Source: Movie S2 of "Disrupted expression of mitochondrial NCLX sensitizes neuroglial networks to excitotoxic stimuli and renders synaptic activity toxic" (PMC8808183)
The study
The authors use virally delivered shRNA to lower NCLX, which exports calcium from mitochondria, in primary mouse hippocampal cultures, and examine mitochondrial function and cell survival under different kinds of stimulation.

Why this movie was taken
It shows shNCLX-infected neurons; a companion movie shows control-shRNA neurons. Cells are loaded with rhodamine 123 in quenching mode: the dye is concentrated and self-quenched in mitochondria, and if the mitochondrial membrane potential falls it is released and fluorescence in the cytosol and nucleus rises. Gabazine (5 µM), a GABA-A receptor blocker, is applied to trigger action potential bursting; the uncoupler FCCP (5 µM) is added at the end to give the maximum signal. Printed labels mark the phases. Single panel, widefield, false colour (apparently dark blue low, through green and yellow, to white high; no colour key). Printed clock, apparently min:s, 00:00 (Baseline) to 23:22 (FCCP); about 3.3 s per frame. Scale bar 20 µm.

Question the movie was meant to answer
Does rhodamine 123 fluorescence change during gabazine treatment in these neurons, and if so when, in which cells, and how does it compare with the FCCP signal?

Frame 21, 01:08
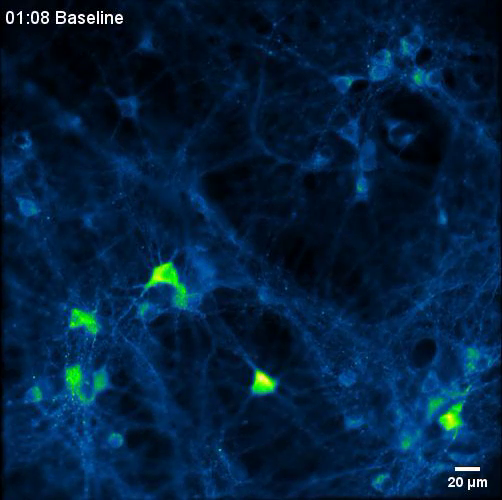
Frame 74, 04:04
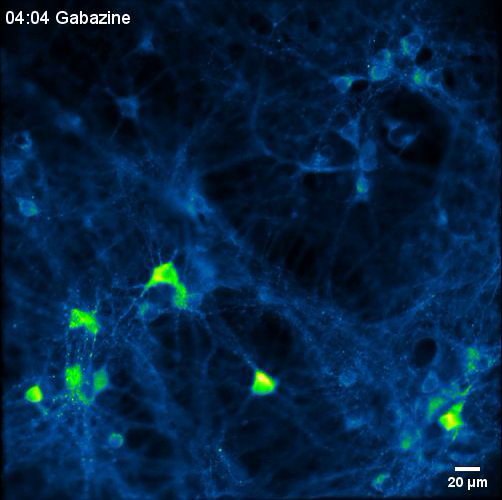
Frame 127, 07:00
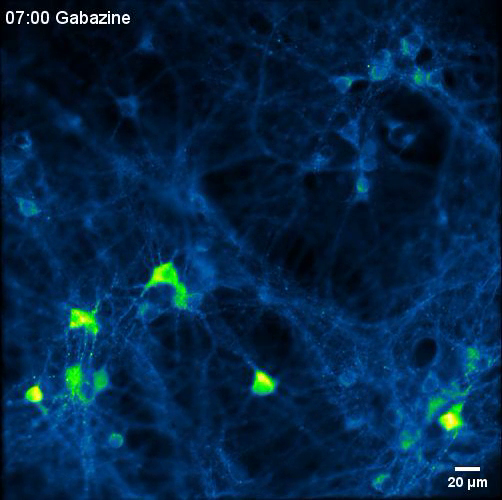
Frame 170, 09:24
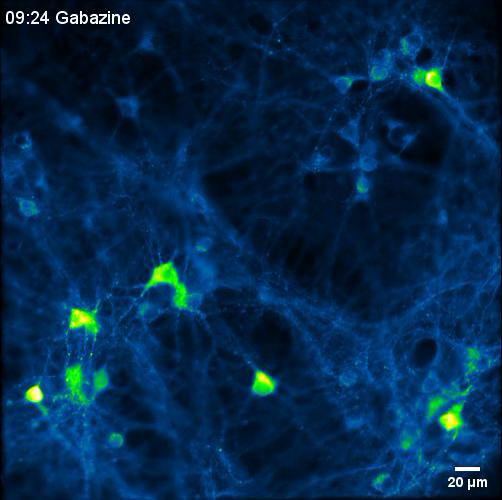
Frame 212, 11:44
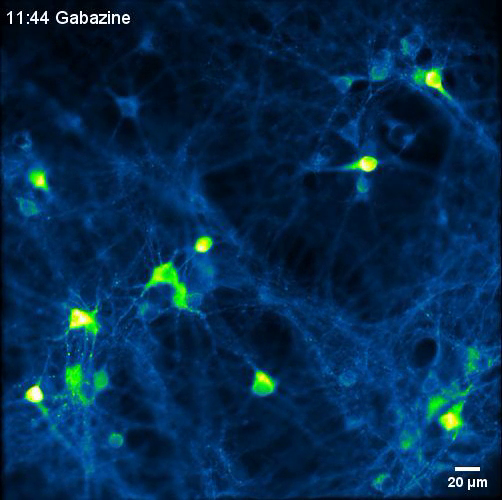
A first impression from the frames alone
A neurite may depolarise and recover minutes before its own soma collapses. The process that brightens from about 02:40, is clear at 03:20-04:40 and has largely faded by about 07:00 lies on the same line as the long processes that fill with dye when the neuron below the upper cluster collapses at 10:34-11:44. The notes treated these as unrelated. If the process belongs to this cell, a dendrite released dye reversibly about seven minutes before the soma failed. That would suggest failure starts in dendritic mitochondria, close to synaptic calcium entry, and later spreads to or recurs in the soma. Ownership is inferred from alignment. A focus change or a crossing neurite from another cell is possible.

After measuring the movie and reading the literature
Dye wave in neurite preceded soma collapse
In one neuron from a culture depleted of a mitochondrial calcium exporter, dye release crept along a neurite that is probably its own and faded minutes before the cell body lost its mitochondrial charge, but such neurite events were no commoner near cells that collapsed than near cells that did not.

First, what counts against the idea. If neurite dye release starts or foretells somatic failure, it should be commoner around somata that later collapse. It was not: strong reversible transients lay near 3 of 9 such somata and 18 of 57 that never collapsed. The test is coarse, because rings include other cells. Of six cells traced by hand, two show process before soma (A, B), one is mixed (C) and three do not (D, E, F). Ownership by sparse fill, neurite calcium, and neurite Ru360 block cannot be tested here.

The observation itself stands, for one cell. The process left of soma A begins to brighten at frame 49, 40 s after the gabazine label. A bright zone moves inward at about 0.6-0.7 µm/s, averages 31% of the local FCCP step while the soma is at 2%, and has mostly faded by frame 97. A weaker event with a different profile follows at frames 103-120. Neighbours stay within about 5 units and drift is negligible. The soma's main rise comes at frames 187-194, some eight minutes after the first distal rise.

Ownership is likely. The early line and the line that lights at collapse agree within about 1-2 px, their profiles correlate at 0.95, and dye later grades outward from the soma. A bundled neurite remains possible.

The sequence is not a simple march into the soma. The first wave died before reaching it. At the final collapse the soma's small rise (frame 158) preceded the left process (169-178). Similar events occur in baseline and after collapse, and some waves in the distal curved part run outward. Cell B's process also brightened before its soma collapsed and in step with A's (r about 0.79; only 5.6% of other transient pixels reach 0.7), hinting at a shared driver, but from two or three slow episodes. In control S1, 0 of 2 late-rising cells traced show an earlier process wave; that movie is quieter but not silent.

The source paper reports nuclear dye only. Fig. 6E contains rise-and-fall nuclear traces; nothing read describes processes. Ru360 abolished the knockdown's nuclear effect. The nearest known result is dye waves at 0.7±0.2 µm/s in TMRM-loaded hippocampal neurons without NCLX loss. Another Rh123 study finds the large secondary loss stronger in the soma.

Seen: a reversible, travelling dye signal in a neurite before a soma collapse, one cell. Inferred: ownership and mitochondrial origin. Untested: cause. This is a new case of a known kind, and dendritic initiation is not shown.

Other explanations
1. A bundled neurite of another cell, perhaps the neuron at (318,158) (about 20%). For: widefield, crossing fibres, episode 1 begins beside that neuron's lower left tip, and only +3 reaches the soma edge. Against: the r = 0.95 match with episode 3 and graded fill from soma A. The needed test, a sparse fill, cannot be run here.
2. Dye- or light-driven oscillation not specific to NCLX loss or gabazine (about 50% as underlying cause; compatible with the best explanation). For: transients in S2 baseline, oscillating somata and slow rises in shCTRL S1, TMRM waves at 0.7±0.2 µm/s in untreated hippocampal neurons. Against: Ru360 abolished the shNCLX-shCTRL difference in nuclear signal; not tested in neurites.
3. Focus, drift or field-wide brightness (about 3%): neighbours do not follow.
4. Mitochondrial transport or swelling (about 7%): the speed fits transport; filling over about 35 µm and fading fit it less well.
5. Shared network event: A and B processes correlate at r = 0.77-0.79. Of 356 other transient pixels, only 5.6% correlate this well (>=0.7) with A, and 1 of 114 circular shifts, the zero shift itself, does as well. Slow, smooth traces with two or three episodes make this suggestive only.

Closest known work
NEAREST: PMC3587568 (opened). Cultured rat hippocampal neurons with micromolar TMRM show oscillations and waves of cytosolic dye starting in somata or neurites, at 0.7±0.2 µm/s; oscillations could persist in FCCP and did not follow calcium. Same: slow reversible waves of a quenched cationic rhodamine, same speed. Differs: TMRM, no NCLX loss or gabazine, and waves came after a large whole-cell rise. Left as new: the same kind of wave with Rh123 in an shNCLX culture, in one cell about 8 min before its soma collapsed.
PMC4547083 (opened): Rh123 in cortical neurons under NMDA; the secondary loss is larger in the SOMA than in dendrites, while ATP falls faster in dendrites. Same dye and comparison; weighs against dendrite-first collapse.
PMC6083050 (abstract opening only, not opened): review of dendritic mitochondrial calcium toxicity.
PMC8808183: source paper.

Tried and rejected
Neurite transients as a marker of coming collapse (not supported: 3 of 9 against 18 of 57). A general neurite-first rule (2 of 6 traced cells). Drift, focus and field-wide brightness (rejected). Consistently inward waves (rejected: along the long curved process the wave at path 144-152 LEADS path 104 by 12-14 frames, so those run outward). Identical repeats (rejected: episode 2 profile r = -0.25 with episode 1). Travel in cell B (little or no lag). Clean absence from control (rejected: S1 is quieter, not silent).

